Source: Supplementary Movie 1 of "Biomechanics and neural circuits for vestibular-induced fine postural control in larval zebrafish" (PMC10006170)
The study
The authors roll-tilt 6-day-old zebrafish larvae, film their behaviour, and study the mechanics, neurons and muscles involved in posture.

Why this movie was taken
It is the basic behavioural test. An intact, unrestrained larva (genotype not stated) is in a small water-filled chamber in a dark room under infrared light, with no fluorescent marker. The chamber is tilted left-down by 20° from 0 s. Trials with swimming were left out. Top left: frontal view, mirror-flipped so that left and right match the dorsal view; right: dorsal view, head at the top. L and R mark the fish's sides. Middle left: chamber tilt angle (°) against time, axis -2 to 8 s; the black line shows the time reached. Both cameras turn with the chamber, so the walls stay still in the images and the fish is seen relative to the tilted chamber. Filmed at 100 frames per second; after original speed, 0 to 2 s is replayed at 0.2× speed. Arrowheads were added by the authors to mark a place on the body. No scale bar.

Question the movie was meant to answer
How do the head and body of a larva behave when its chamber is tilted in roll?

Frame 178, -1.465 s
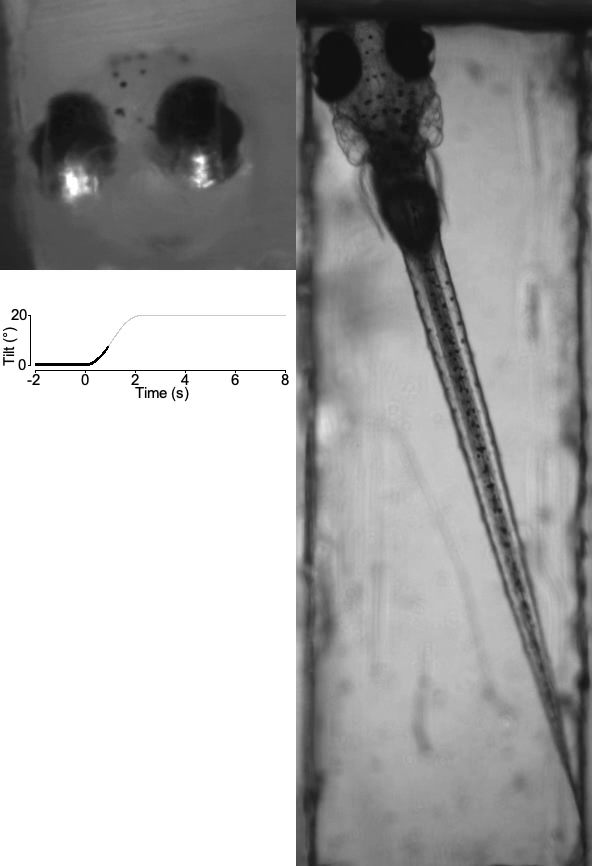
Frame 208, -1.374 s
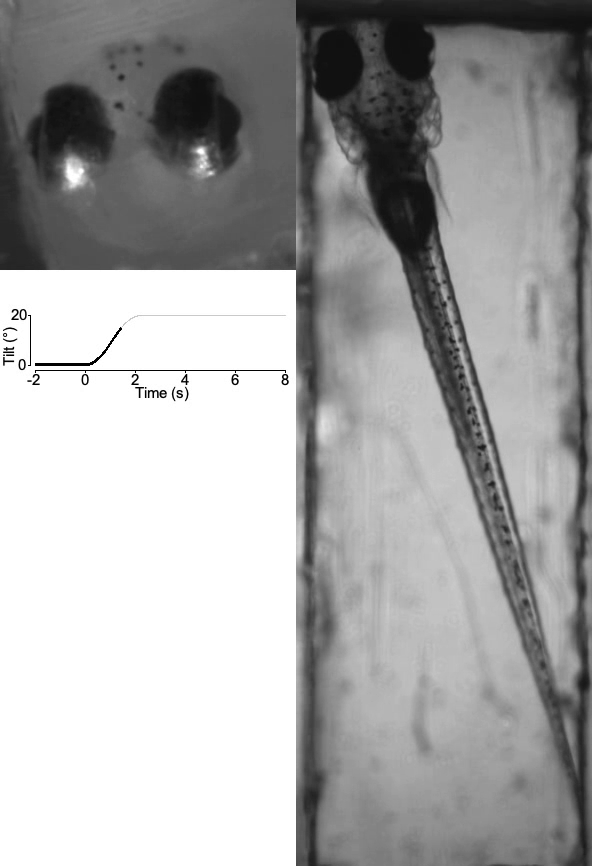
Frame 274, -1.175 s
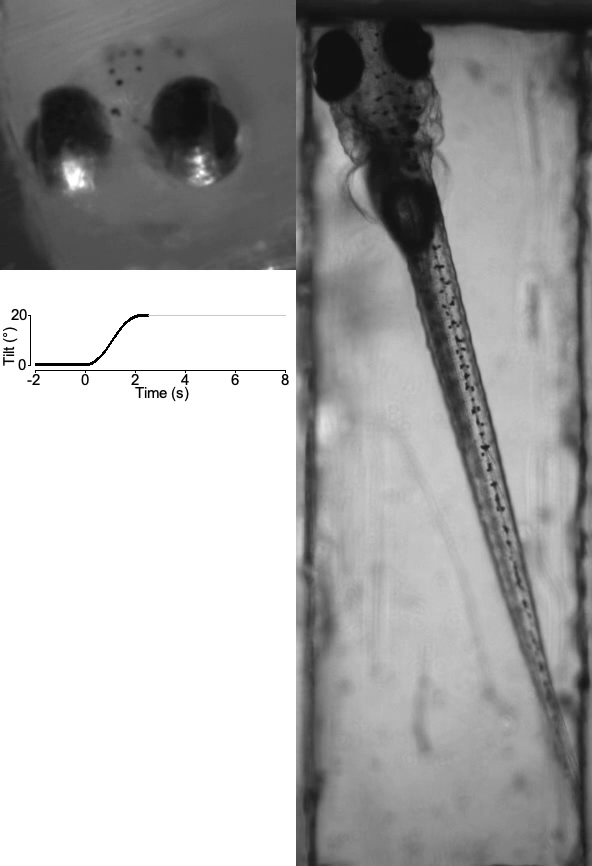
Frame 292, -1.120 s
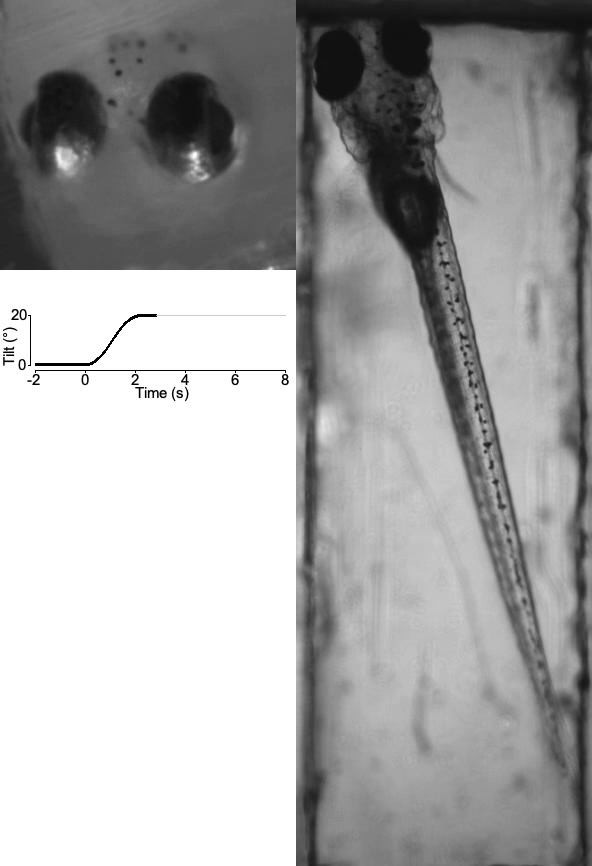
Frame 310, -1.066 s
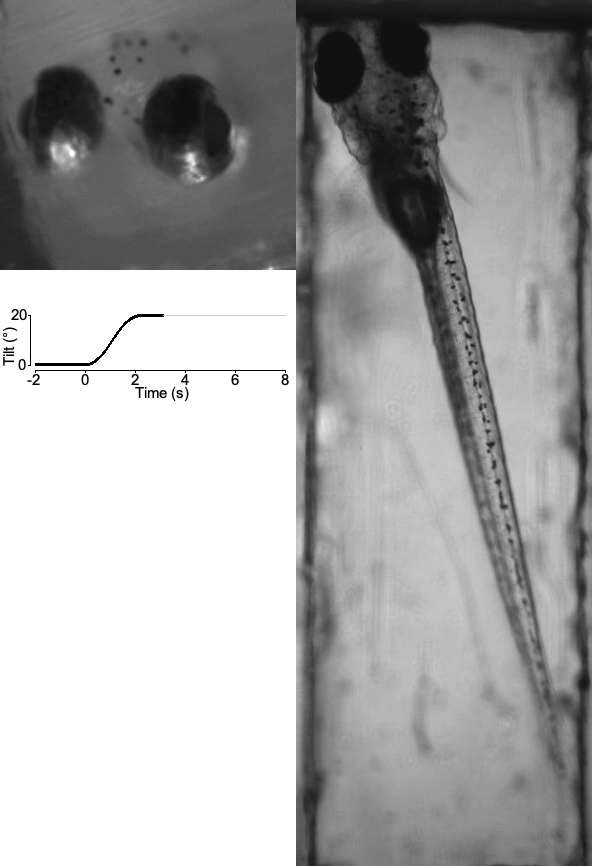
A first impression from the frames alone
A second phase of righting after the visible bend has mostly gone. Head roll relative to the chamber (slip) may track righting torque better than head angle does, because a small body in viscous water is carried round with its chamber. Using the notes' estimates, the head holds still while the chamber turns at roughly 13°/s (about 1.1-1.4 s on the plot clock). Slip is still about 12°/s at 1.7-2.0 s, falls to around 5°/s by 2.0-2.5 s, and rises again to 10-13°/s at about 2.5-2.85 s. The first phase coincides with the bend. The second comes when more than half of the bend has relaxed, so a bend that shifts buoyancy in proportion to its depth does not easily explain it. It could reflect a second muscle action hidden by projection, trunk twist, a fin contribution, delayed water motion, or loss of wall contact.

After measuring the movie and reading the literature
Righting surge comes in steps with fin strokes
In one trial a tilted fish larva turned upright in a second spurt after a brief lull, and the spurt came mostly as small jerks at the moments of its fin strokes; whether the fins cause it, and how much body bend remained, cannot be told from these movies.

What could not be tested comes first. One trial per condition is available, no movie alters the fins during a trial, and the body bend cannot be read in the critical second, because the dorsal camera turns with the chamber and its view is over 10 degrees oblique from 1.85 s (33); the authors stop measuring bend there (25).

The observation itself stands. The frontal view has been turned back to gravity: its wall rotates 19.6 degrees (19, 27), contrary to the background note. Head roll in it matches the authors' trace (17, 23). Against the imaged wall, the head slips at 14.5 deg/s at 1.7-2.0 s, 2.8 at 2.0-2.25 s and 14.9 at 2.5-2.85 s (21), with noise of 0.7-1.8 (31). But slip also falls to 5.7 at 1.4-1.7 s, so the righting is a train of bursts, not two phases.

The bursts sit on fin strokes. Strokes detected from fin pixels alone, without using roll, coincide with rightward steps in 6 of 6 cases at 2.0-3.6 s and in 4 of 4 at 0.7-1.9 s, where sampling is 100 fps (40). The two strokes in the lull give 1.0 and 1.2 degrees; the four in the second burst 1.7-2.6. At rest after the tilt, 13 of 13 strokes also step right by about 1.0 degree, but the head drifts back (41). The kick is thus ordinary fin rocking, larger and not undone in the second burst. This is timing, not cause: with a 0-100 ms window the effect is marginal (p about 0.05), and regular strokes at 20 Hz make p-values generous.

Evidence against fins as the sole cause is direct: the finless fish has a smaller lull and rebound, 6.5 to 9.9 deg/s (31). A dip at 2.0-2.3 s in four of four movies points to the chamber stopping, though the deflated fish shows no rebound and that trial may add nothing.

Apparent bend falls from 5.0 to 0.3 degrees by 2.75 s and ends at -5 (33). Corrections leave 0.8-3.4 degrees at 2.85 s, still a fall of over half, but they rest on an assumption that the data cannot fix (38). In methylcellulose, where the view stays usable, slip after the stop falls with the bend and shows no second phase; slip was, however, oddly low during that tilt (31, 34). Head-fixed muscle calcium shows one main peak (44). A second muscle action is not needed and not excluded.

The source plots this trace and says that fins may contribute partly (13); a review holds that larval fins do not stabilise roll in slow swimming (39). What remains new is the stroke-by-stroke match in one trial. The test is to align the authors' 24 intact and 17 finless trials to strokes and to the chamber stop.

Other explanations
1. Lull caused by the chamber stopping (jolt, water lag, sensory effect), then resumption. For: slip dips at 2.0-2.3 s in 4 of 4 movies. Against: the main trial has a similar dip at 1.4-1.7 s; the deflated drop may simply be the chamber stopping under a fish that never rights; water spin-up in a 1 mm channel is about 0.1 s (estimate), worth about 1.5 deg/s. 30%, and may coexist with the stroke reading.
2. Second muscle action or trunk twist. For: bend and slip do diverge, even with correction. Against: in methylcellulose, where the view stays within 10 deg until about 5 s, slip after the stop falls with bend (7.5 deg/s at about 9 deg; 3-4 at 6-7); during the tilt itself, though, slip was only 0-4 deg/s at bends of 5-9 deg, which a simple proportional rule does not explain. Head-fixed posterior hypaxial muscle calcium (Fig. 8c) has one main peak and a decay with small shoulders. 8%.
3. Water turning back at 2.5-3.2 s: too late for a 0.1 s spin-up. 2%.
4. Lost wall contact: the tail tip is near the right wall early and clear by frame 280. Not excluded. 7%.
5. Tracking or display artefact: same trace in Fig. 1c and three trackers agree. 3%.

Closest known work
PMC10006170 (source, opened): same trial, bend reflex, partial fin contribution at population level. Left as new: the slip curve and the stroke-by-stroke match (6 of 6, plus 4 of 4 during the tilt) in one trial. PMC4097112 (review, opened in part): finless larvae keep roll and yaw stability in slow swimming and larval fins serve respiration; differs as this larva was not swimming and was tilted. PMC6783269 and PMC9908314: abstracts only, fin-body synergy in climbing and vestibulospinal tilt responses; not opened.

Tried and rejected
First wall fit lost the edge; replaced. Analytic tilt profile differs from the imaged wall by up to about 1 deg; lull and rebound stayed with either. Fin signal from image contrast failed after 2.5 s; replaced by transient dark pixels. My first stroke split picked strokes from the slip itself, which inflates steps ('92% in steps'), and its late values used a wall trace that wanders after 5 s; both withdrawn and replaced by checks. A late slip test in a check (13 strokes, mean 0.45, 6-8 positive) suffers from the same wall drift; head-only gives 13 of 13. Projection correction of bend is not identifiable. Methylcellulose wall tracking was poor, so another movie's wall curve was used. One dorsal script failed on Movie 3 and was fixed (33, 34).

